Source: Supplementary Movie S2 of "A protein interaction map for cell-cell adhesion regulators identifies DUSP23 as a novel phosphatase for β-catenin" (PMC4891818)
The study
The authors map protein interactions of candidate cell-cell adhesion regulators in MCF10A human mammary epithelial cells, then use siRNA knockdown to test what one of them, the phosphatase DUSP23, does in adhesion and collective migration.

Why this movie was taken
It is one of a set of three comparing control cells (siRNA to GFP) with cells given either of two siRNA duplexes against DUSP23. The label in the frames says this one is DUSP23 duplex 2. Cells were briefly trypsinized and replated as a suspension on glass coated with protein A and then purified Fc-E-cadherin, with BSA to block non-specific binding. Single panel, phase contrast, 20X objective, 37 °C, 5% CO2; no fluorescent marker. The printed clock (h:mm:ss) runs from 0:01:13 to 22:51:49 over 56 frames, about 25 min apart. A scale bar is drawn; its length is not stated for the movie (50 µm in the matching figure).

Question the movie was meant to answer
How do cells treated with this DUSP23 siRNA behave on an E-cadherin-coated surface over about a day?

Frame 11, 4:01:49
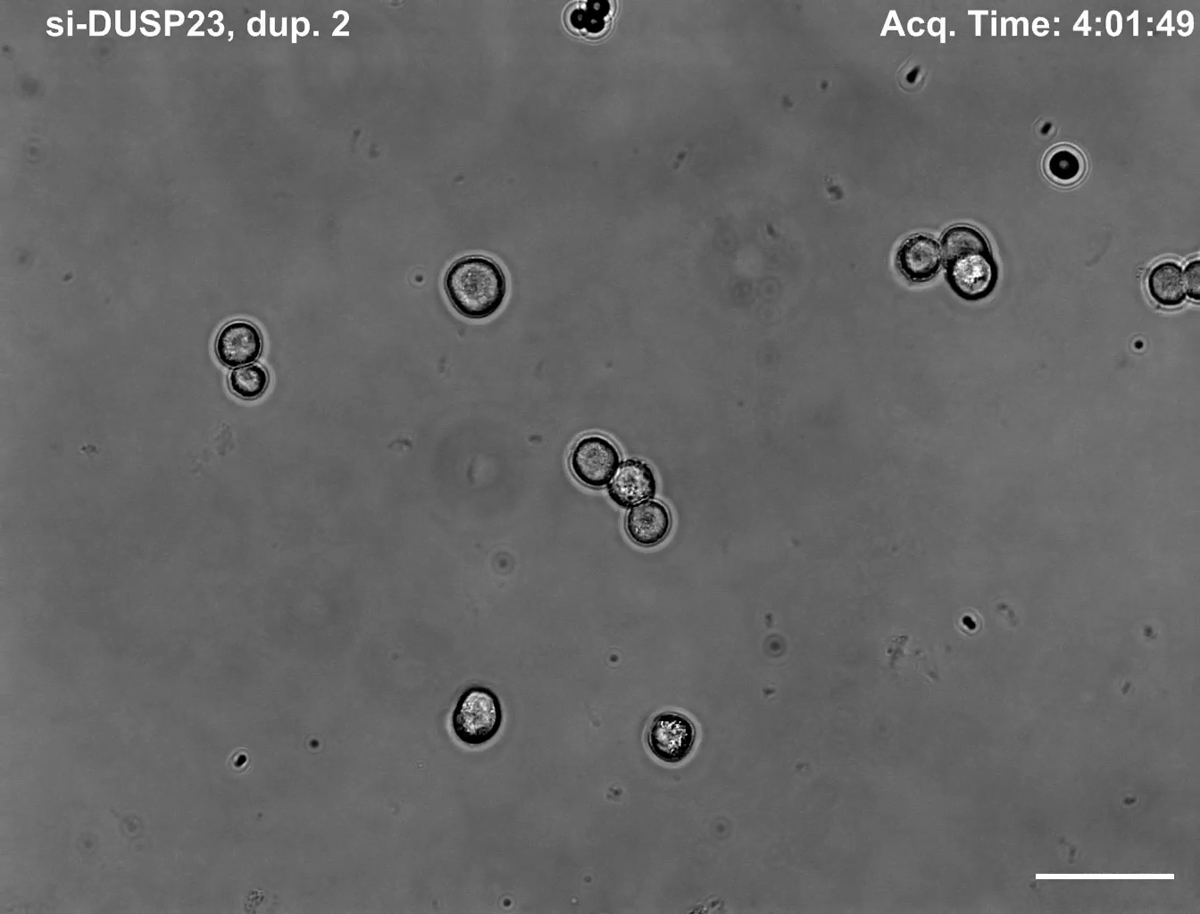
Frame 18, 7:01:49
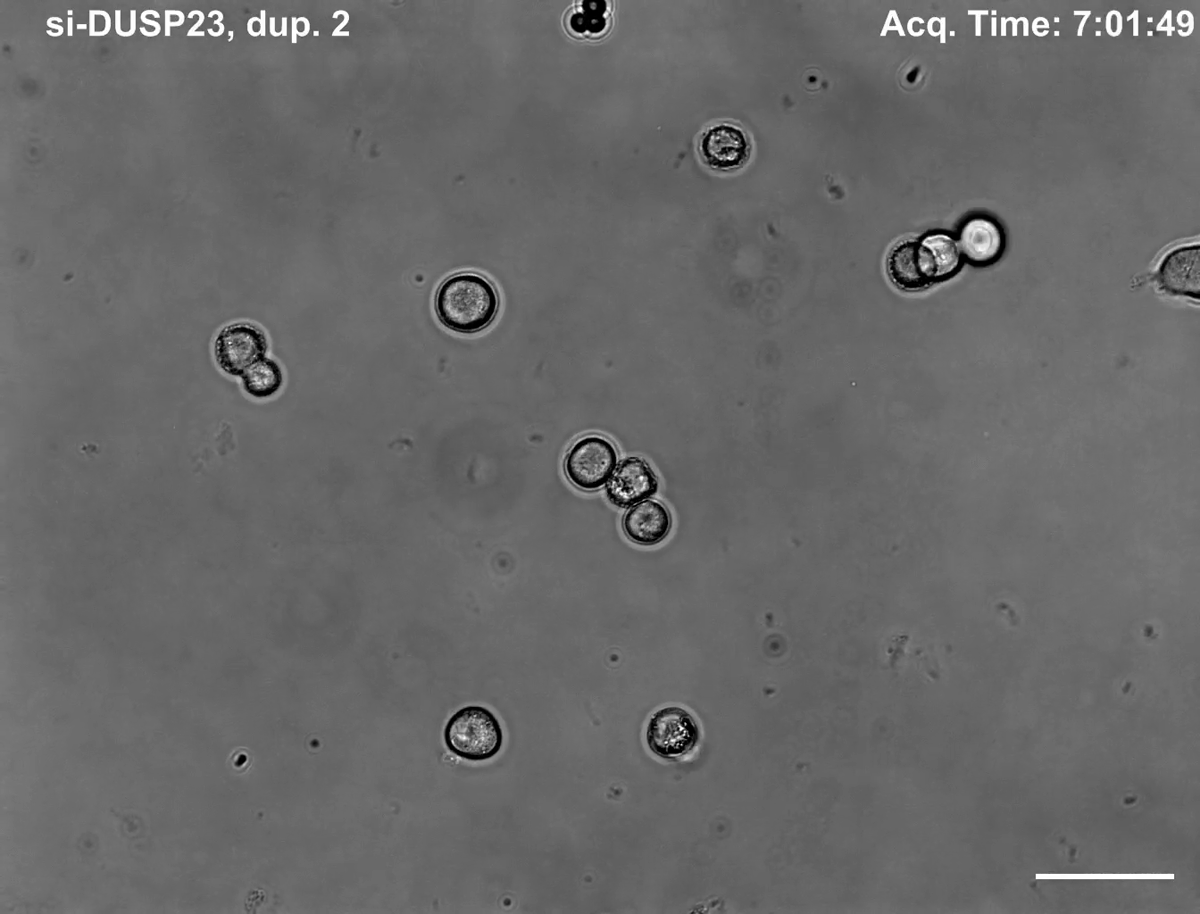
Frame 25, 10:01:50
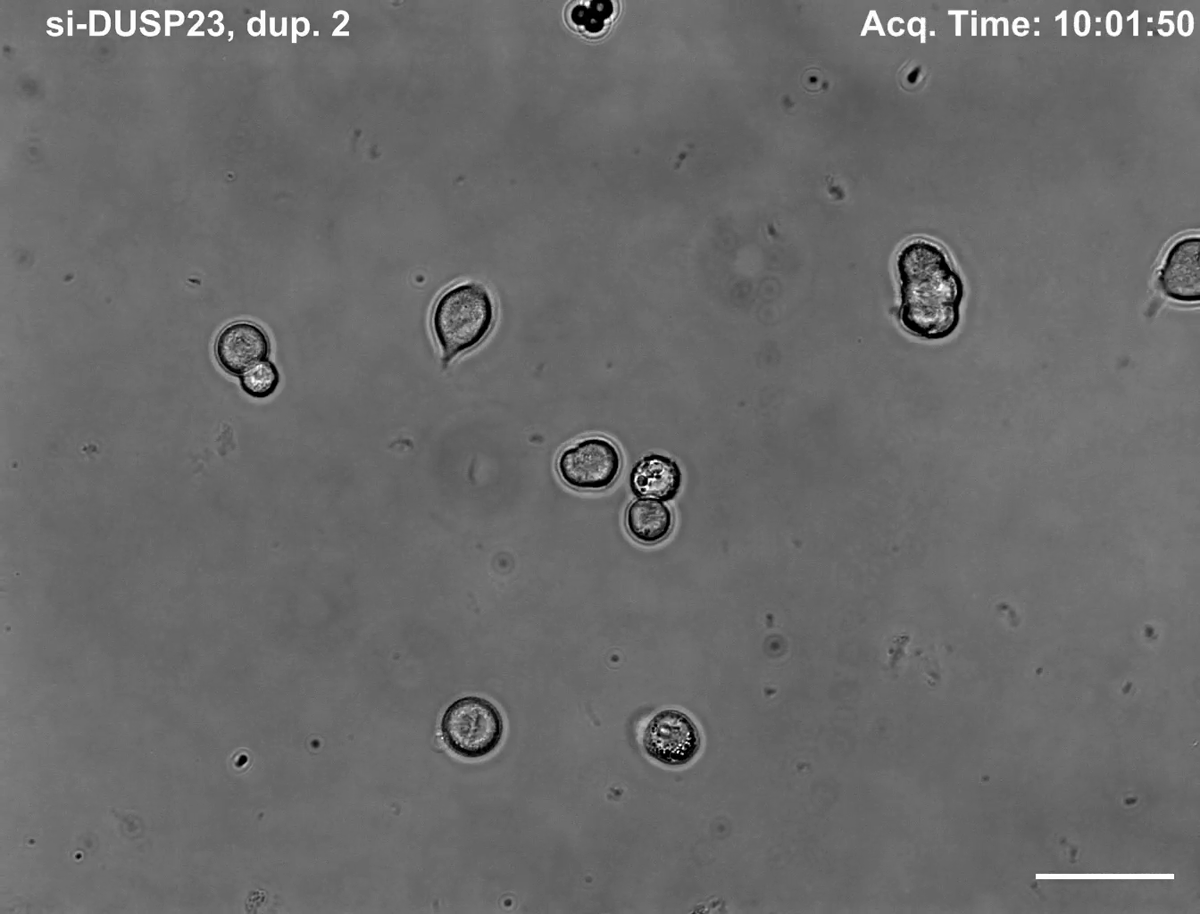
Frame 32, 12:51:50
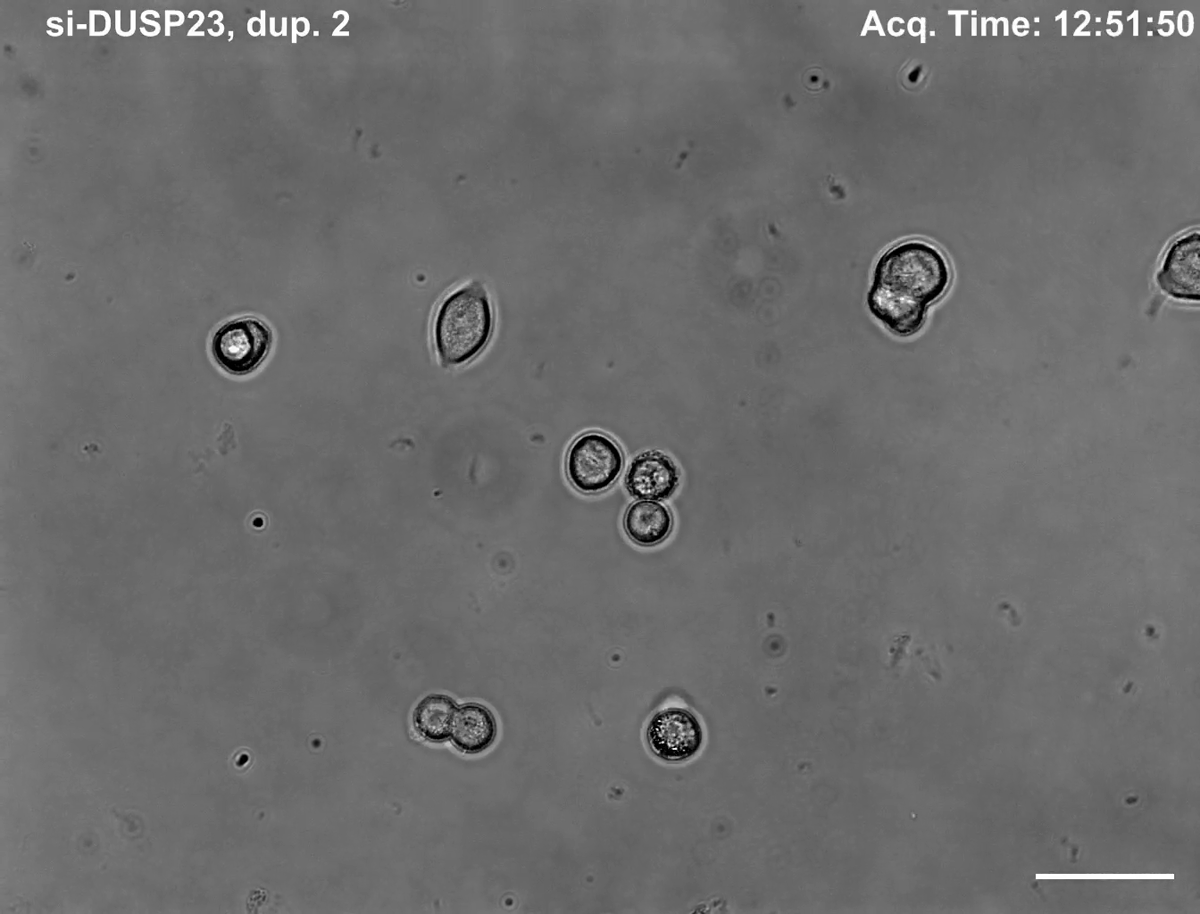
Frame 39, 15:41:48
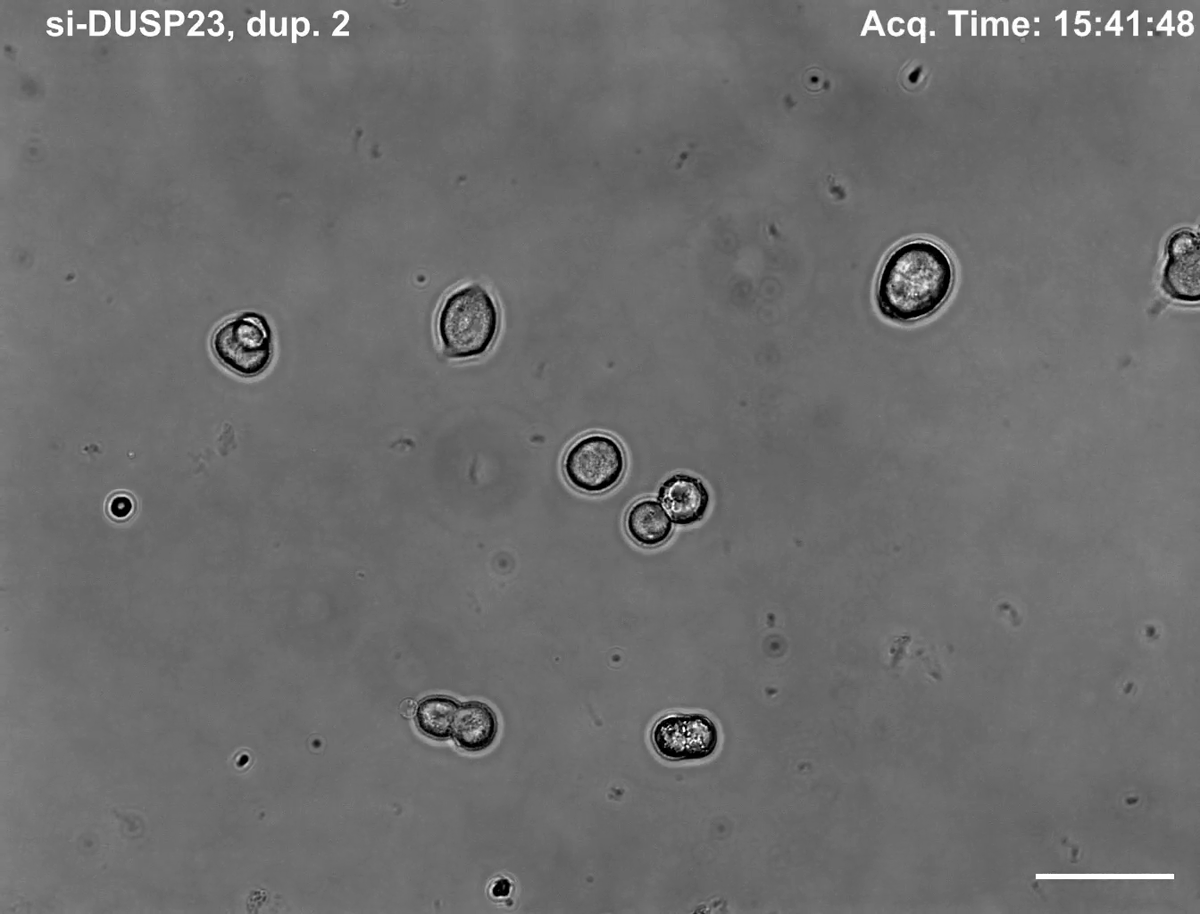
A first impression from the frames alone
A steady drift acts as an internal adhesion test: some round cells hold while loose bodies are swept past. Frames: loose objects move mainly toward the top of the field at several separate times. These include a swollen ghost (frames 5-8), the small cell that joins the left single (frames 8-10), a rough single (frames 13-19), the dark sphere that leaves between frames 13 and 15, and three dark bodies (frames 35-43, 39-48 and 49-56). Meanwhile the chain's doublet, the large single and the lower pairs stay almost in place for many hours while remaining round. One dark body stops by frame 48 and then stays put. Inference: flow, convection or tilt applies a small common force, so the stationary cells are tethered although unspread. The phenotype would then be adhesion that does not progress to protrusion, rather than absence of adhesion. The same population also contains cells that never catch.

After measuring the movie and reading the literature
Drifting debris does not measure cell adhesion here
Loose cells and debris do creep across the dish in much the same direction while settled cells stay put, but this happens in the control well too, no settled cell in any of the three wells was seen to be carried off, and some dark debris also holds, so the creep cannot tell how well the knockdown cells stick.

The proposed test needs two controls that these movies lack, Fc-only or BSA-only glass and a known force. So neither adhesion strength nor an E-cadherin tether can be shown here.

MCF10A cells depleted of DUSP23 were replated on E-cadherin-coated glass. The first reader saw loose bodies carried up the field past stationary round cells, and inferred adhesion that does not progress to protrusion.

The motion is real: 38 of 39 large displacements, from eight loose objects, go up, while stuck debris stays within 1 µm. All 7 settled cell objects in view at frame 5 are there at frame 56. But the drift is stop-and-go, about 0.1-5.9 µm/min, and the large single is tapered, not round, for much of frames 20-50.

The other wells decide the matter. The same drift is present in the control (37 of 38 upward) and in duplex 1 (15 of 17, more rightward). Across the three fields, 0 of 31 settled cell objects were seen to be carried away; some of this count, for cells that spread or merged, is by eye. A challenge that nothing fails cannot rank conditions. Four of 9 control objects also hold while compact, so this is not peculiar to knockdown. One dark body in each well also comes to rest. With assumed viscosity and size the drag is 13-22 fN, far below single-bond forces (established knowledge).

Some evidence runs the other way. Cells hold about 21 h, whereas the held dark sphere and trio in the main movie, and a sphere in the control, eventually left. So cells may hold better than dark bodies, and real attachment is likely. In the main field none of 7 objects is flat at the end, whereas 5 of 9 in the control spread or join spread groups: a true difference in spreading, already reported, in one field each. Duplex 1 is intermediate, with at least 3 of 15 spreading flat.

The cause of the drift is untested. Ghosts and cells do not differ in speed (p=0.48), so flow and tilt are not separated; I lean to flow. My earlier idea of a common jolt at 5 h is withdrawn, since two of its three objects were already moving.

The paper states that knockdown cells attach and spread less, and its washout, a much stronger challenge, leaves about a third to two fifths as many cells; fibronectin adhesion is similar. It does not mention drift. Pumped flow on E-cadherin-coated capillaries is the established form of the test (PMC7319294).

Verdict: real motion, ordinary chamber drift, no usable adhesion reading.

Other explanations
1. Knockdown cells are tethered by E-cadherin but specifically blocked before protrusion. For: main 7 of 7 hold and none is flat at f56, versus 5 of 9 control objects spread or merged into spread groups. Against: 4 of 9 control objects also hold compact; at least 3 of 15 dup 1 cells spread flat after about 11 h, others grow a thin skirt; the main large single tapers; the paper's washout finds fewer attached knockdown cells. About 10%.
2. Flow versus tilt as the driver. Tilt of about 0.8 degrees would give 30 fN with assumed density. A speed test did not separate them: ghosts median 2.2 (n=8 steps) and cells 2.4 µm/min (n=11) do not differ (p=0.48); dark bodies are slower (main 1.2, dup 1 0.6, GFP 0.8; p=1e-5, but steps are repeated within objects and most cells were measured earlier). Direction differences and stop-go motion lean to flow: 60:40.
3. A shared jolt at about 5 h. Three dark spheres moved in f12-15, but two had been moving just before (GFP 9 px steps from f10; dup 1 16-36 px at f11-13). Not supported; withdrawn.
4. Stage drift: against, static debris fixed. <2%.
5. Active migration of loose cells: against, ghosts and dark bodies move likewise. <2%.
6. Holding by nonspecific sticking or settling: not separable from specific adhesion; about 35% for some cells.

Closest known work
PMC4891818 (source, opened): same cells and surface; reduced attachment and spreading, with a washout count; no account of drift or of single cells holding without spreading.
PMC7319294 (opened at passages), nearest to the proposed test: 4T1 cells on capillaries coated with E-cadherin ectodomain, percentage remaining at increasing pumped flow; p120 rather than DUSP23, known flow rates. What is left as new here: only the incidental drift, which is not a usable test.
PMC4227875 (keyword search within paper): CD148, another tyrosine phosphatase promoting cadherin adhesion.
PMC3968077, PMC4320234 (abstracts only): force spectroscopy on immobilized E-cadherin; live single stem cells on an E-cadherin matrix.
One search for convective drift of loose cells found nothing relevant; that is a limit of the search.

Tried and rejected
Registration excluded stage drift. Automatic linking failed for fast and spreading objects; replaced by hand-linked detections and position retention. Lost tracks were then checked by eye: a dup 1 cell lost at f53 had joined the cluster above it, not detached. Speed by class to separate flow from tilt gave no answer. A shared jolt at 5 h was proposed and withdrawn. Patch following of the trio and of fast jumps failed (correlation <=0.5), so these were judged by eye. With 20-30 min between frames, identity of fast objects is inferred. Hold-versus-pass fractions per condition were not calculated: too few passing cells.

